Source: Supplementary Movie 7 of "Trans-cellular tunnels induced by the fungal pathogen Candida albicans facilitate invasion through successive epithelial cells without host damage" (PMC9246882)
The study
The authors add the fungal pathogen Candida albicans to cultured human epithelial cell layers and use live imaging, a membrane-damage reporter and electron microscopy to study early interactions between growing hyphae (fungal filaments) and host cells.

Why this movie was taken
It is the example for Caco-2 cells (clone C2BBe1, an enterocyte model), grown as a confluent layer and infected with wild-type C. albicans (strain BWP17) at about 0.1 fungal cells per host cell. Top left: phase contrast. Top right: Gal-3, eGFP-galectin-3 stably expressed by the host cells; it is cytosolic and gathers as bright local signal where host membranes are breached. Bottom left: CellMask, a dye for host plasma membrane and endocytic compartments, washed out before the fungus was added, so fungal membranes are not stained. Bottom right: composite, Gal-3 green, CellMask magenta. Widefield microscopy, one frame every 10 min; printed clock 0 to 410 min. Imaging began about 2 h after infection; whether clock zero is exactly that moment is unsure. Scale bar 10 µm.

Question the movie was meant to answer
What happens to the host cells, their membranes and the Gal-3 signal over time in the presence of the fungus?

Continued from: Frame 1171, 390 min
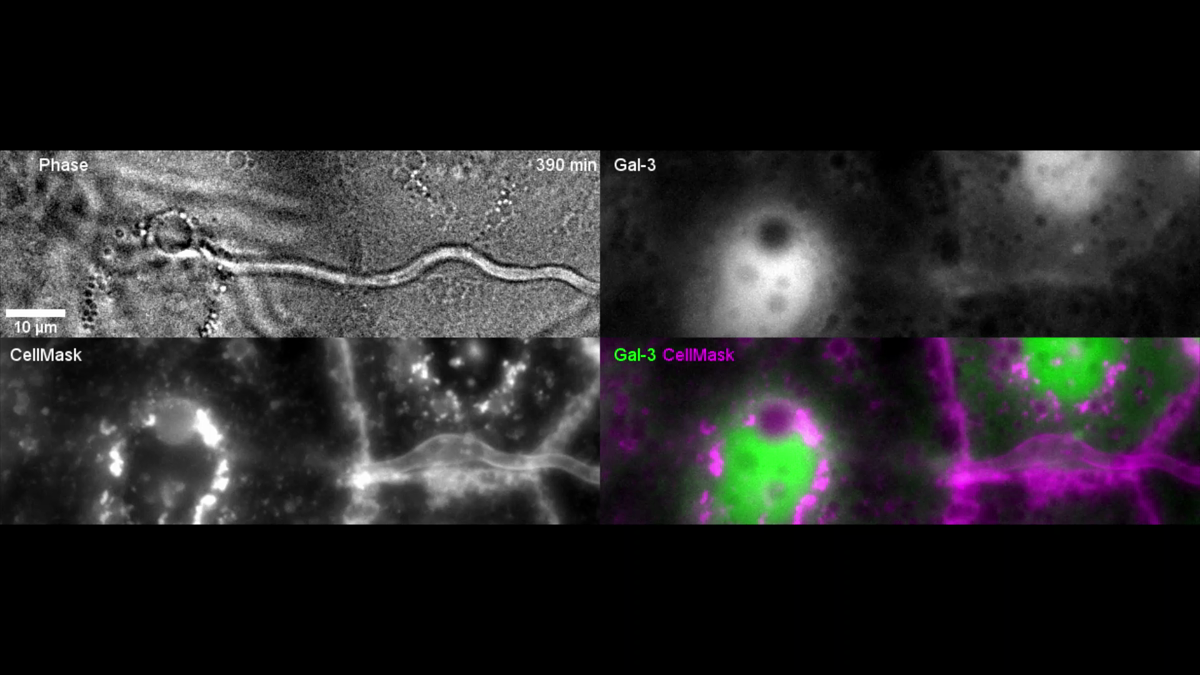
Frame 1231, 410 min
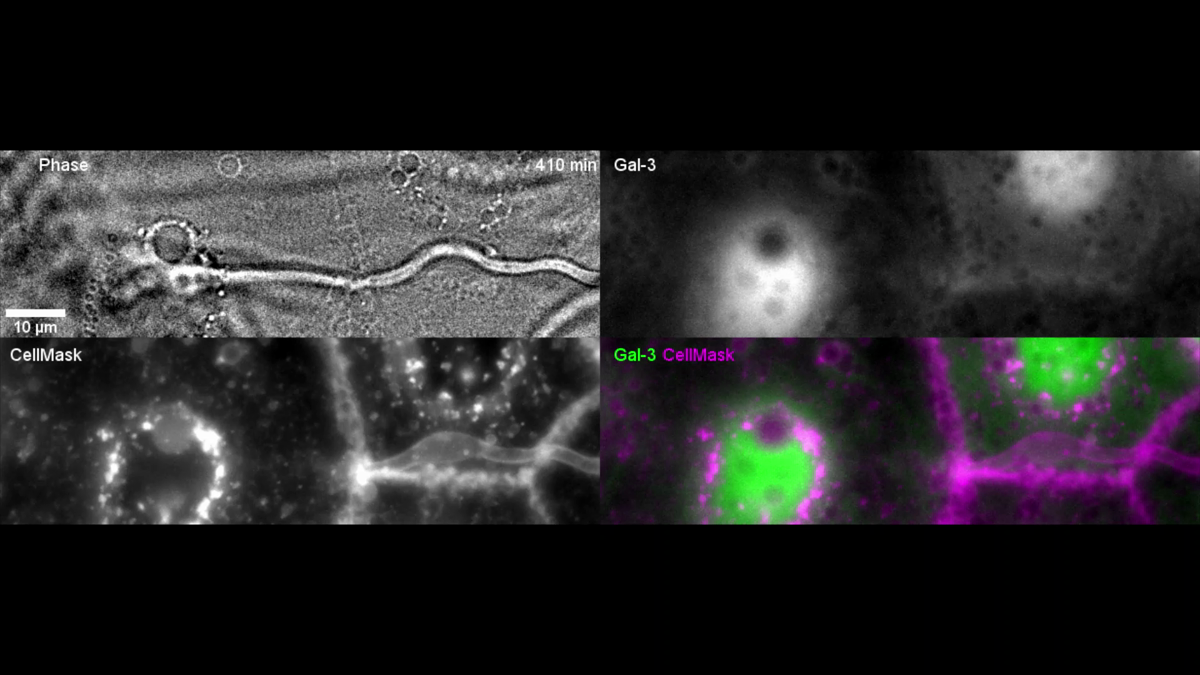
Both traversed cells keep their nuclei, borders and moving endosomes as the movie ends, with the hypha lying through them as an established shaft and the second cell's sleeve still ballooned around it. The tip is already beyond the field, so its growth cannot be followed. At the bend the sleeve remains about 4.6 µm wide, with the thin hypha along its nuclear-side wall, so the swelling has levelled off rather than burst or collapsed. Its lower edge is distinct from the cell border beneath, which favours an inflated pocket over a displaced border. Small CellMask-positive bodies overlie it; whether they are inside the space is unclear.

The Gal-3-positive body beside the sleeve persists at 400 min and is fainter at 410 min, where phase shows a small rounded, refractile body. Leaving focus would look the same as losing Gal-3. Diffuse Gal-3 also remains at the first crossing. Neither spreads along the sleeve, so they do not show a large breach, but slight local damage cannot be excluded. The vacuole still excludes the reporter.

Other filaments, one slanting across the first cell and one curving below the far junction, show no obvious CellMask sleeve in this plane, so their invasion is unproven. Overall, this movie supports prolonged tunnelling across cells without lysis or widespread membrane rupture; later damage remains possible.

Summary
A *C. albicans* hypha crossed part of this Caco-2 sheet without lysing the cells or causing widespread membrane rupture. Hyphae extend at the tip, while epithelial cells can accommodate the shaft by stretching or adding plasma membrane. A fungal body at the edge elongated from 0 to 20 min, and its hypha reached the first cell's vacuole by 70 min. It advanced little in projection until about 150 min, probably because it was diving steeply into the cell: the three-dimensional view of this field (Supplementary Movie 8) shows a membrane pocket there by 100 min. From 160 to 230 min it ran past the nucleus in a closed CellMask sleeve. It slowed at the first border (about 230-270 min), drew it into a tent, then jumped about 9 µm by 280 min. It crossed the second cell, lay just past the far border by 350 min and left the field by 370 min. From about 360 min the sleeve in the second cell ballooned from about 2.5 to 4.7 µm and stayed wide. Gal-3 never coated the sleeve; only a diffuse patch at the first crossing and a late small body beside the balloon appeared. Nuclei, endosomes and the Gal-3-excluding vacuole persisted to 410 min.

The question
The host cells stay alive in appearance while their membranes deform around the invading hypha, and Gal-3 is not strongly recruited. The 190-250 min frames show the sleeve lengthening with the tip, 270-280 min shows the border tenting and being passed, and 310-340 min shows Gal-3 displaced around the leading hypha. In HeLa cells of the same study (Supplementary Movies 1 and 6) the reporter forms sharp, very bright clusters, so it can report breaches; nothing comparable appears here. The movie therefore answers clearly for large, lasting damage during these 410 min, but not for slight or brief breaches. The three-dimensional view supports passage within cells, and in C2BBe1 layers translocation is mainly transcellular and invasion does not need host actin polymerisation (PMC5989070); each membrane's owner is still not identified here. There is no uninfected control or viability dye, and this is one field.

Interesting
First, the hypha slows at the first border, which tents before the tip jumps. The junctional cortex may be a mechanical checkpoint. Confidence is moderate, from one crossing. Imaging labelled actin and E-cadherin while altering myosin activity would test it.

Second, the pocket balloons in the second cell about an hour after the tip has passed, while the hypha stays thin. That it is real is fairly certain, since Supplementary Movie 9 shows the same around another hypha. Fluid entry, added membrane or a leak from the pocket could drive it; I cannot choose. A fluid tracer in the medium, imaged with a membrane marker while osmolarity is changed, would separate them.

Third, two weak Gal-3 signals sit where membranes are most strained: the diffuse patch at the first crossing from 280 min, and a body about 2 µm wide, 1.5-1.7 times brighter than nearby cytosol, beside the balloon from 370 min. They could be thick cytoplasm and a bleb, or slight damage; confidence is low. Confocal imaging with a cytosolic control protein that does not bind sugars, plus ESCRT and lysosome markers, would decide. Epithelial cells do use both ESCRT and lysosome exocytosis to repair membranes during *C. albicans* invasion (PMC8755444).

